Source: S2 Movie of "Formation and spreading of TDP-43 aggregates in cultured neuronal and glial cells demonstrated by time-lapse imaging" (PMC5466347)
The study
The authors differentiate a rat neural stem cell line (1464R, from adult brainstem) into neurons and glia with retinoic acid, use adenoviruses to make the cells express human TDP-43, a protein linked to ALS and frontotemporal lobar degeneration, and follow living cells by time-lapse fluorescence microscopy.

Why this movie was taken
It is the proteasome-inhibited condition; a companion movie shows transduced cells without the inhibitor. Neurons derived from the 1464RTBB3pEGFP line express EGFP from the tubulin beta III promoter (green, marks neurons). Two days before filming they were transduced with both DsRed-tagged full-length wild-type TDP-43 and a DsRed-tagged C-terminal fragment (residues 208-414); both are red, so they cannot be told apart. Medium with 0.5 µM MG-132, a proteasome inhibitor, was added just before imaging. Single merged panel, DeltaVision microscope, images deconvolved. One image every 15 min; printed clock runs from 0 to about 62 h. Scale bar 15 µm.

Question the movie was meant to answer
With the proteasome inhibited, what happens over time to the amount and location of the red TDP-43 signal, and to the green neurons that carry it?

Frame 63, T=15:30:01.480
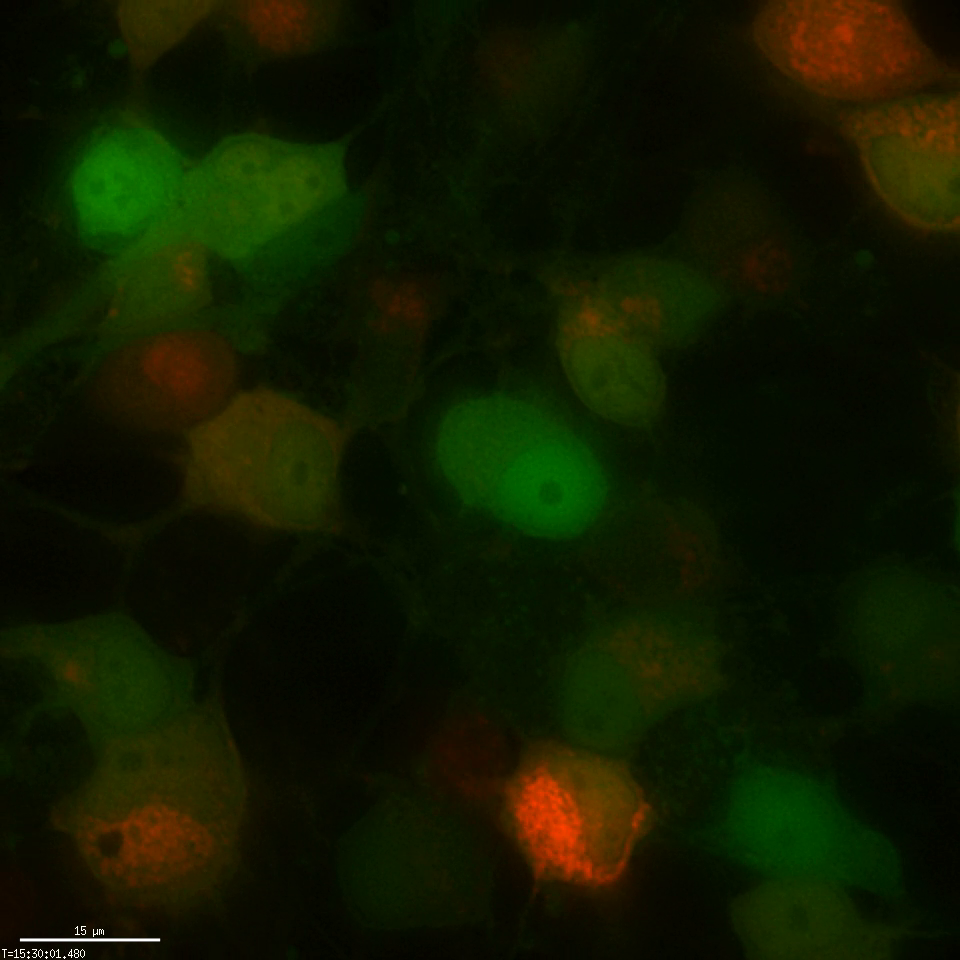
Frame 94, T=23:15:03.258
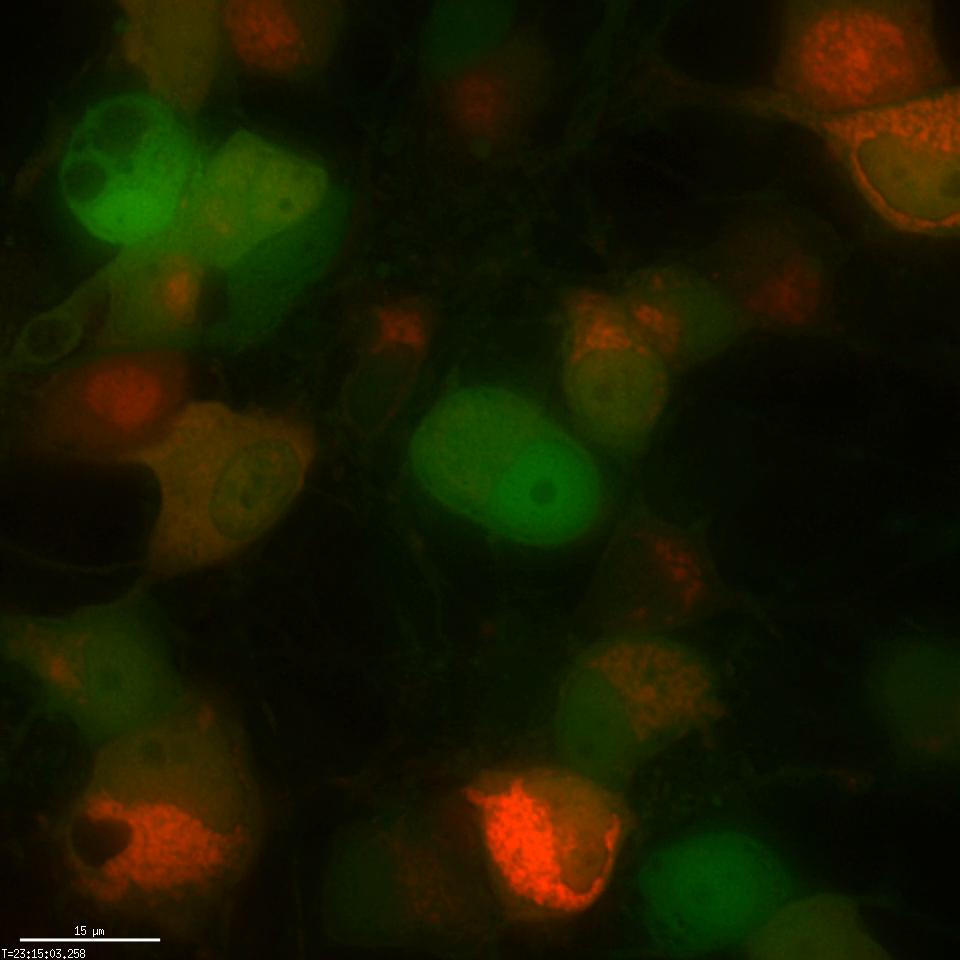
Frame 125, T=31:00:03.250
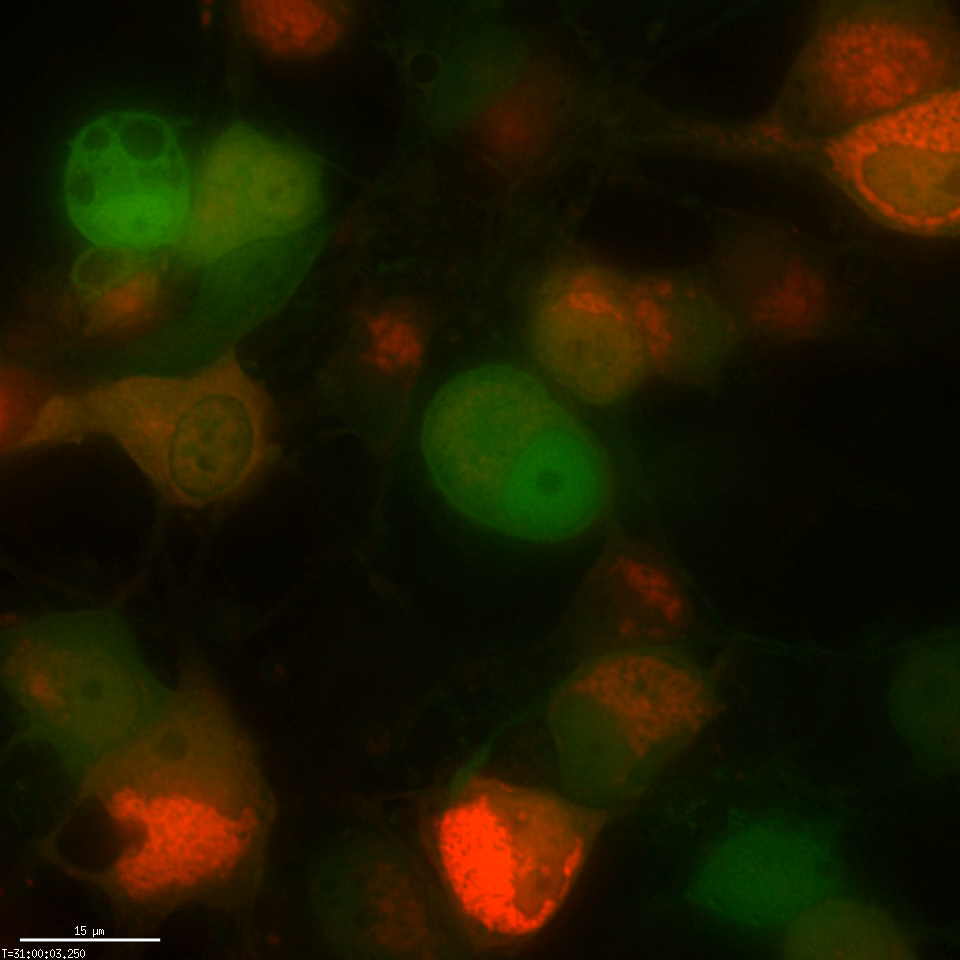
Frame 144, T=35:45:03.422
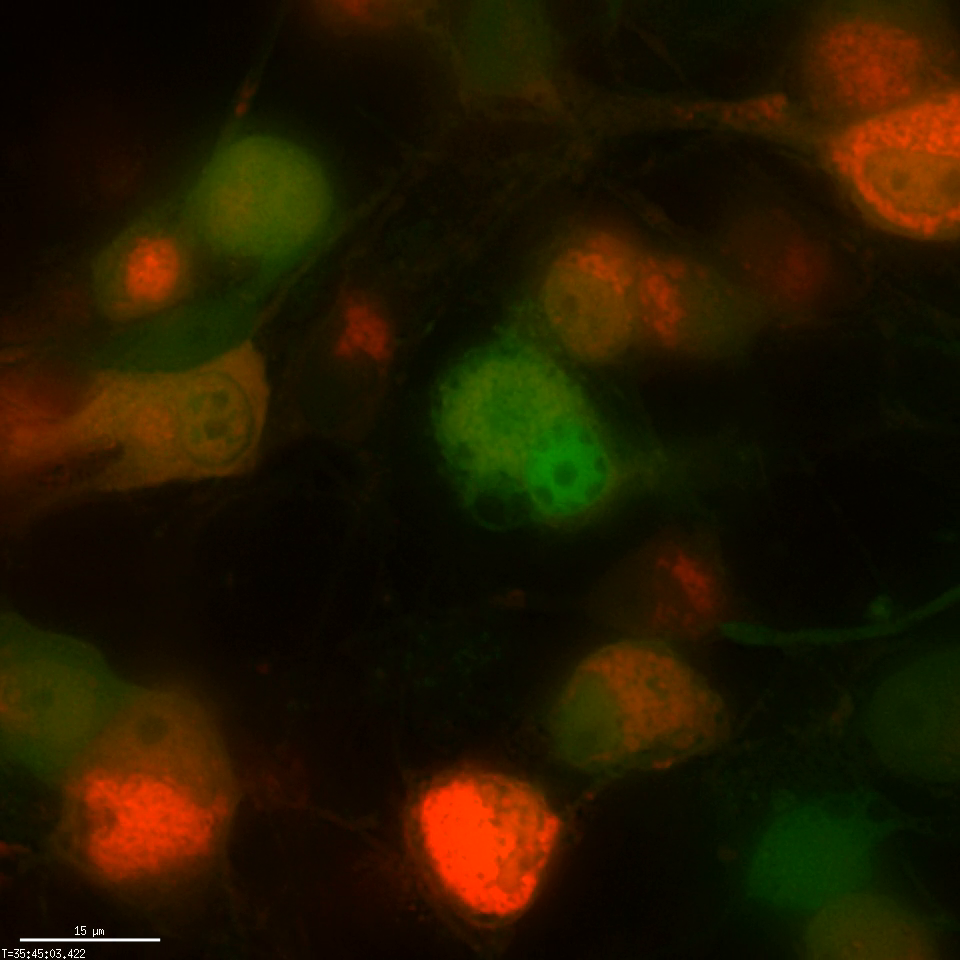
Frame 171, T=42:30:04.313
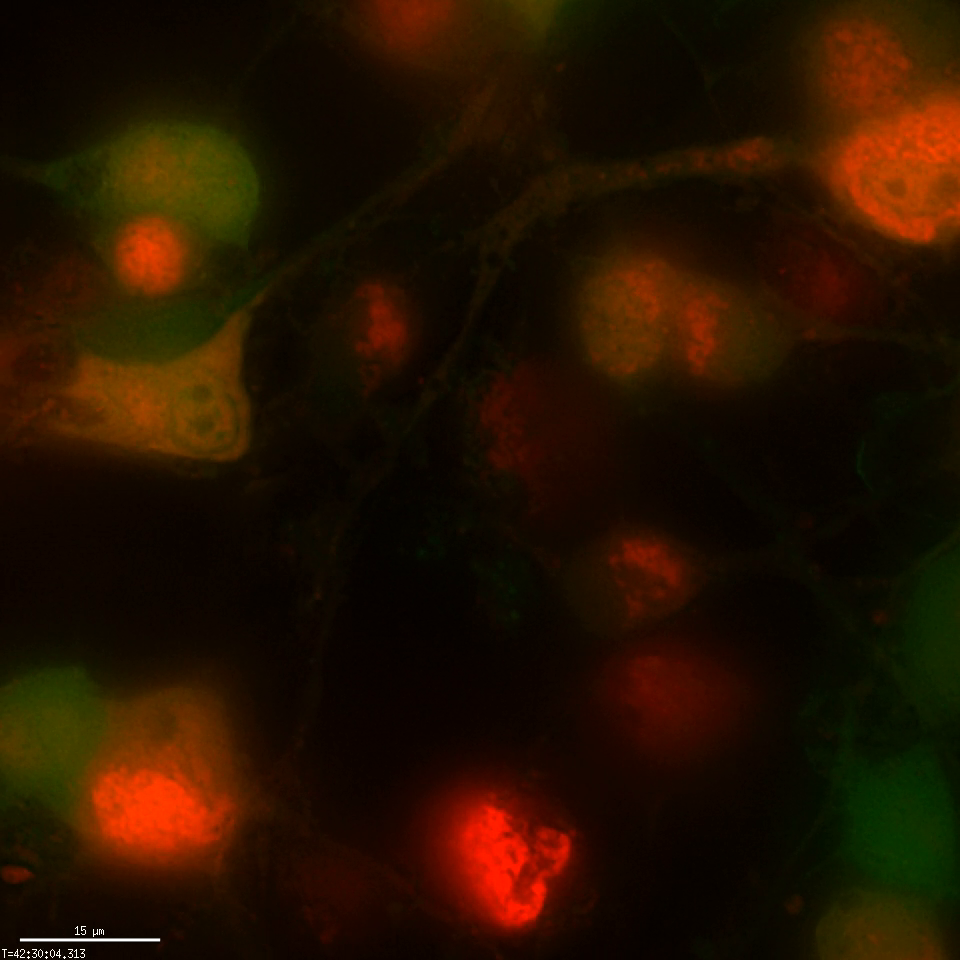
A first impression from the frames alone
A neuron with substantial cytoplasmic TDP-43 never forms a dense inclusion, yet ends full of large vacuoles. Seen: DsRed rises steadily and stays mostly diffuse in the cytoplasm, dimmer in the nucleus, for about 60 h while neighbours form dense clusters. Round cavities then enlarge until they crowd the soma in the last two hours, with EGFP and TDP-43 kept between them. Inference: soluble cytoplasmic TDP-43 may be a separate handling state, perhaps dominated by the fragment, in which the cell fails to condense or sequester the protein and fails by vacuolation. Inclusion formation and vacuolation may be alternative outcomes. MG-132 alone may also cause the vacuoles.

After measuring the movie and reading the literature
Neuron with evenly spread TDP-43 fills with vacuoles
In a culture treated with a proteasome blocker, one neuron kept TDP-43 evenly spread without a visible clump and ended full of bubbles, but a neighbour with little TDP-43 bubbled too, so the bubbles cannot be pinned on unclumped TDP-43.

The decisive control is missing: none of the movies shows untransduced or DsRed-only neurons in MG-132, and no organelle or solubility marker was used. What can be checked is one neuron and a few neighbours.

The observation is mostly real for that one neuron. DsRed-TDP-43 in its cytoplasm rises about fourfold, from 38 to 159 grey levels, with no compact inclusion in the imaged plane. At the end, red and EGFP vary together and by similar amounts, whereas in an inclusion cell red varies two to three times more than green. Cavities appear around frames 237-241 and expand through frame 249. Two details go against the description: the nucleus is no longer dimmer by frame 219 (ratio 0.99), and a brighter zone lies near the nucleus around frames 128-171. The movie ends with the cell at the image edge and still green, so its death is not seen.

The proposed meaning cannot be decided. Against it, a low-red neuron in the same field, with about one eighth of the target's red-to-green ratio, develops large cavities and loses its EGFP, although it already had a cavity in the first frame. One inclusion cell also has an enlarging cavity, possibly not inside it. In favour of it, only that 1 of 5 followed inclusion cells showed a giant cavity, while the other four vacuolated cells lacked a typical inclusion. Those cells were chosen because they vacuolated, so the count is not a rate, but it prevents me from claiming that the two outcomes are independent.

Diffuse appearance does not establish solubility. In S3 Movie a vacuolated neuron loses EGFP between two frames (124 to 20) while red falls only from 170 to 137. That cell is an imperfect match: it has a saturated red centre, its residue shrinks by the next frame, and protein could condense on rupture.

I favour general late injury under MG-132 that does not require much TDP-43, at about 60%. That cause is inferred. The no-inhibitor movie lacks giant cavities but is one field, and the paper's survival curves show that TDP-43 adds harm.

The source paper already displays what appears to be this neuron as the Fig 4C arrowhead, through to its vacuolated state at 62 hours, and describes swelling and collapse. I viewed only Fig 4. The nearest other paper, PMC3146516, reports MG-132-induced cytoplasmic TDP-43, aggregate-like in only some neurons, before late death. What is left as new is a single-cell remark, not a separate TDP-43 state.

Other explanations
1. Unclumped TDP-43 and vacuolation as the alternative to inclusion formation: about 20%. For: target lacks an inclusion in plane to 62 h; 4 of 5 followed inclusion cells lack giant cavities. Against: a low-red neuron vacuolates; 1 inclusion cell also has a cavity. That the protein is soluble is not shown, and fragment dominance cannot be tested as both species are red.
2. TDP-43 load drives vacuolation with MG-132, whatever its form: about 15%. For: target vacuolates late, at high red; paper's survival curves. Against: the low-red upper-left neuron.
3. Optical or deconvolution artefact: about 5%. Against: cavities are in both channels, sharp, and grow over frames.
Compatible with any of these: the cell was censored before aggregating, or its inclusion lies out of plane.
S3 as a test of solubility: between f60 and f61 masked EGFP falls 124 to 20 while red falls 170 to 137; a distant green cell stays at 45. So widespread red may already be insoluble. Against that use: 3-4% of that cell's box is saturated red at f54-60 with a compact bright centre, so it is not a clean diffuse cell, saturation distorts the red loss, the residue area halves by f62 (13848 to 6961 px), and condensation on rupture within 20 min is possible.

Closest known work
PMC5466347 (opened): same cell, displayed in Fig 4C, described as swelling and collapse. Left as new: only the remark that it vacuolates without a visible inclusion.
PMC3146516 (opened, passages) is the nearest other paper: MG-132 in primary neurons gives cytoplasmic TDP-43, aggregate-like only 'in a subset of neurons', and late death. Same: accumulation without visible aggregates in many neurons, then death. Differs: endogenous TDP-43, fixed cells, 5 uM in the viability test; no vacuoles in the passages returned.
PMC7873879 (opened, passages; review): proteasome inhibition, mostly with a second agent, with ER and mitochondrial dilation and vacuolation. Differs: cancer cells, no TDP-43 in the passages returned; it also cites proteasome inhibition alone as not effective in killing breast cancer cells, which weakens the parallel.
PMC4196165, PMC6941136 (abstracts) and PMC9171420 (abstract): not opened. PMC2821110: recalled from memory, not available, a lead only.

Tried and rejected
Automatic void fraction across cells: undercounts the upper-left neuron (0.02-0.10 where large cavities are plain; also 0.047 at f40 where none is obvious), so used only for timing in the target. Patch against whole-cell inclusion measures used unequal regions and were replaced by whole-cell correlation and CV. Correlation alone is a weak inclusion detector: the inclusion cell reaches r 0.84 at f149, so CV carries the contrast. Several cells change together at f142-144: whole-field difference rises only to 3.16 from about 2.5 and a neighbour's green is steady (62 to 59), so no splice or channel dropout, but a focus shift or shared disturbance is not excluded. Searches 31 and 36 gave no closer TDP-43 vacuolation case.

